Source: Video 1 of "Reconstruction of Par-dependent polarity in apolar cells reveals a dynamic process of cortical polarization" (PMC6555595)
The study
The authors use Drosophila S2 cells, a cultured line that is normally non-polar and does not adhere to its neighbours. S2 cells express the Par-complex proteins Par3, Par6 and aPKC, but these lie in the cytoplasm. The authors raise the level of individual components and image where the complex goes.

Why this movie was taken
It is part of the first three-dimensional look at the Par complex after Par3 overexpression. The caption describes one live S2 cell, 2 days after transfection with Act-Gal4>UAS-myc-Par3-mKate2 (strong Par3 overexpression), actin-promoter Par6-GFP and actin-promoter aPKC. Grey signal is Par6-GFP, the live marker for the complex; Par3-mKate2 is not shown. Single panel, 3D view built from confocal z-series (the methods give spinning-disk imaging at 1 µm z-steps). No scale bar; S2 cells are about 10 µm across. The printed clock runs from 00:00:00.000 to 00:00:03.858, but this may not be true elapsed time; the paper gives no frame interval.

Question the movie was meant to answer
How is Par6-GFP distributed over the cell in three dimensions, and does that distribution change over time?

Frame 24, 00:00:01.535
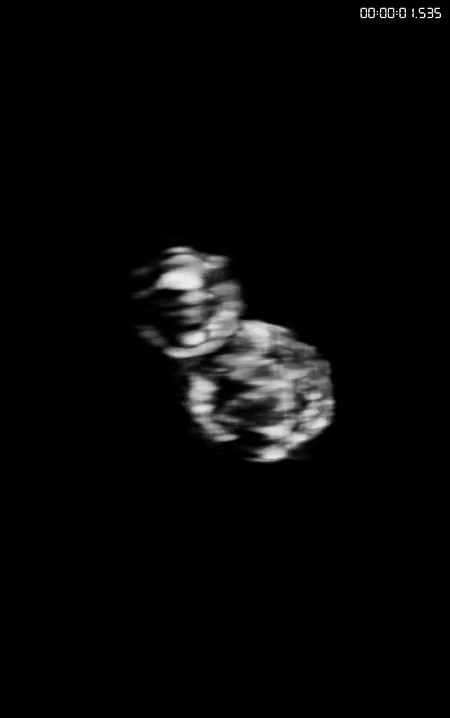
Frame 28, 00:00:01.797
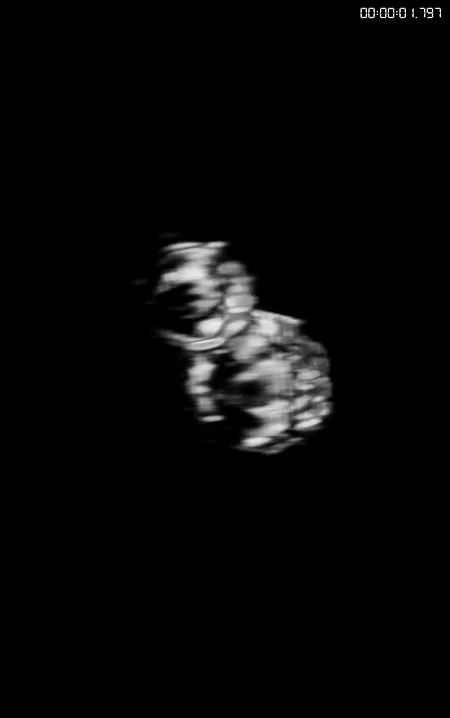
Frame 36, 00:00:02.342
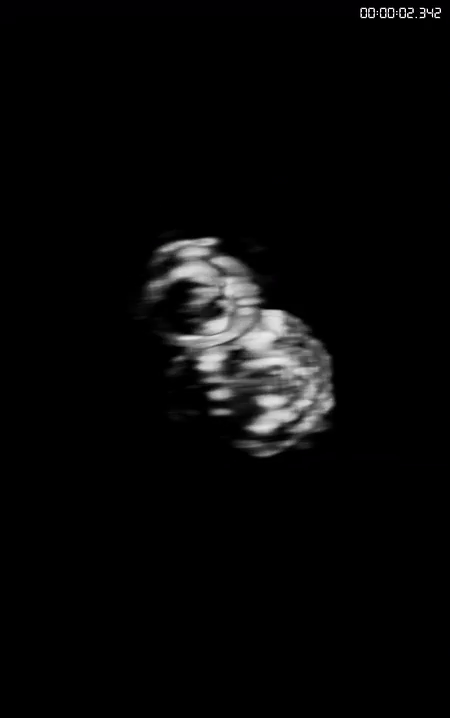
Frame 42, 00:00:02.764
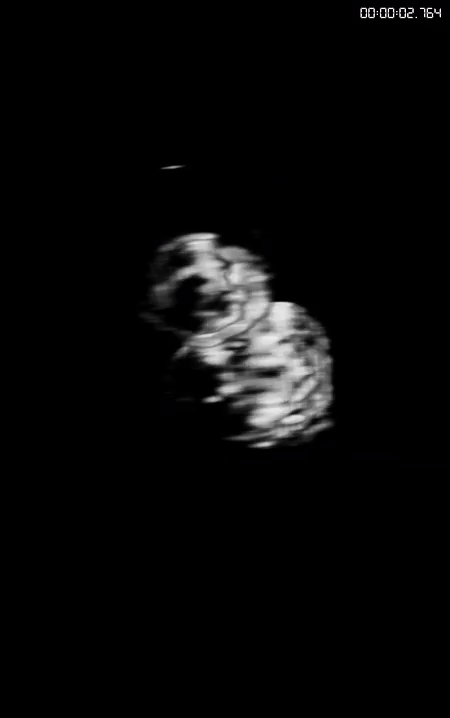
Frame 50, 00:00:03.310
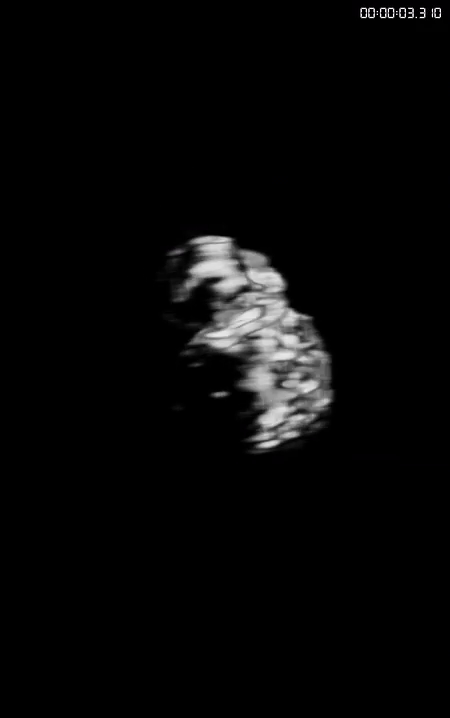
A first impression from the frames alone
Both lobes lose their large Par6 islands from the same side over the same period. Seen: from about frame 24 the column on the larger lobe moves inward and its flank empties. By frames 42-58 the matching side of the smaller lobe carries only a faint, weakening arc, while the opposite sides of both lobes stay densely packed. The notes treat the asymmetry mainly as a property of the larger lobe. Inference: a shared direction points to one common cause, such as the pair rolling together, a cue from the substrate or contact, coordinated cortical flow, or an imaging gradient. The patches are stretched along roughly the same direction as the asymmetry, so that direction is probably the optical axis. Depth-dependent dimming or focal drift must therefore be excluded before calling this polarization. The bright early column argues against static attenuation but not against bleaching or drift during acquisition.

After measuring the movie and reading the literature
One lobe clears its side; the other barely
In a movie of two joined fly-cell lobes carrying polarity-protein patches, the larger lobe clears one side almost completely, while the smaller lobe was already sparse on that side and at most loses a little more there, so a matched loss with one shared cause is not established.

What could not be tested comes first: there is no raw stack, membrane marker or bead, and no other movie holds two fully imaged live lobes. This is one pair and one event.

Strong Par3 overexpression gives S2 cells large cortical Par islands. The first reader saw two joined lobes lose islands from the same side over the same period and proposed one common cause.

One of the two lobes clearly does this. The larger lobe's left-rim signal rises to about 70 by frames 16-22, then falls to 18 by frame 36 and 1 by frame 58, while the opposite rim stays bright. Its asymmetry index goes from 0.14 to 0.70, a change larger than outline placement can produce, and an outline-free count agrees. Frame 54, rendered differently, shows a faint rim still standing on the empty side.

The smaller lobe is mixed. Its outer rim is dark from frame 1 and its share of rim signal is flat. Its left-third island count falls early, before the period claimed, then is flat. Against this, a fixed 50-pixel strip inside its edge halves, from 47 to 28, near the time the larger lobe declines, and correlates with it (0.58 for frames 20-58); the correlation disappears after frame 28, and a 30-pixel strip shows only a weak trend. The lobe also shifts and widens to the right, which could produce this. A modest retreat is therefore possible, but not the near-complete clearing of its neighbour.

In-plane rolling of the pair is not supported, using a measure that recovers an imposed turn. Rolling about an axis lying in the image plane remains open. Patches are stretched almost horizontally, so the empty side probably lies along the optical axis; yet the early left column was as bright as the right side, and the right side did not dim. Depth dimming may still help keep the smaller lobe's side dark.

The ordinary reading is best, at about 55%: the larger lobe's islands moved and clustered on one side, as the paper says generally of this movie. Such a change of state is a minority outcome in its stability plot, with one similar trace. Its histograms for this overexpression system are static and do not address it. Falling rendered signal in the larger lobe means dissolution or hiding is not excluded. In neuroblasts, patches coalesce through actin-dependent flow; whether flow acts here is untested. Interest is low.

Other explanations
Needed tests that could NOT be run: raw z-stack, membrane marker, bead tracking, many cells. 1) Roll about an axis in the image plane, of the pair or the large lobe, bringing a bare face into view: about 25%; not excluded, and the small lobe does shift right. 2) Roll in the image plane: about 5%; rim patterns turn -24 deg net (large) and -3 deg (small), steps anticorrelated (-0.55, partly sensitive to outline placement); measure recovers an imposed 21 deg turn. 3) Optical or display artefact as the main cause: about 7%. Patches are stretched about twofold near horizontal, so the empty side probably lies along the optical axis (inference). But the left column was as bright as the right side at f16-24 (95th percentile 199 v 205), right-side brightness holds at 187-210, the right edge holds at x 331-340 and whole-image signal does not fall steadily. Depth dimming may still contribute to the small lobe's dark side. 4) Shared cue or coordinated flow: about 8%; only the 50-px strip suggests shared timing.

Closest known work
PMC6555595 (opened): same movie; reports island rearrangement, one-sided clustering and its stability; does not compare the lobes. PMC6524966 (opened; nearest outside paper): neuroblast aPKC patches coalesce into an apical cap by actin-dependent flow; same patch-to-cap theme, but mitotic single cells. PMC8641948 (opened): actomyosin pulses, unoriented in interphase and apically directed in mitosis; possible mechanism, untested here. PMC8258414 (search result only): adhesion-based S2 polarity, different set-up. Left as new: only a per-lobe time course of one pair.

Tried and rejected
Equal, simultaneous clearing of both lobes: not supported, but a smaller simultaneous retreat in the small lobe is not rejected. In-plane roll as common cause. Bleaching, drift or static dimming as sole cause in the large lobe. Frame 54 as a biological dip: rendering change. Index on videos 2 and 3: 0.56-0.99 in one cell each, rough circles and background subtraction, so not comparable in size with video 1.

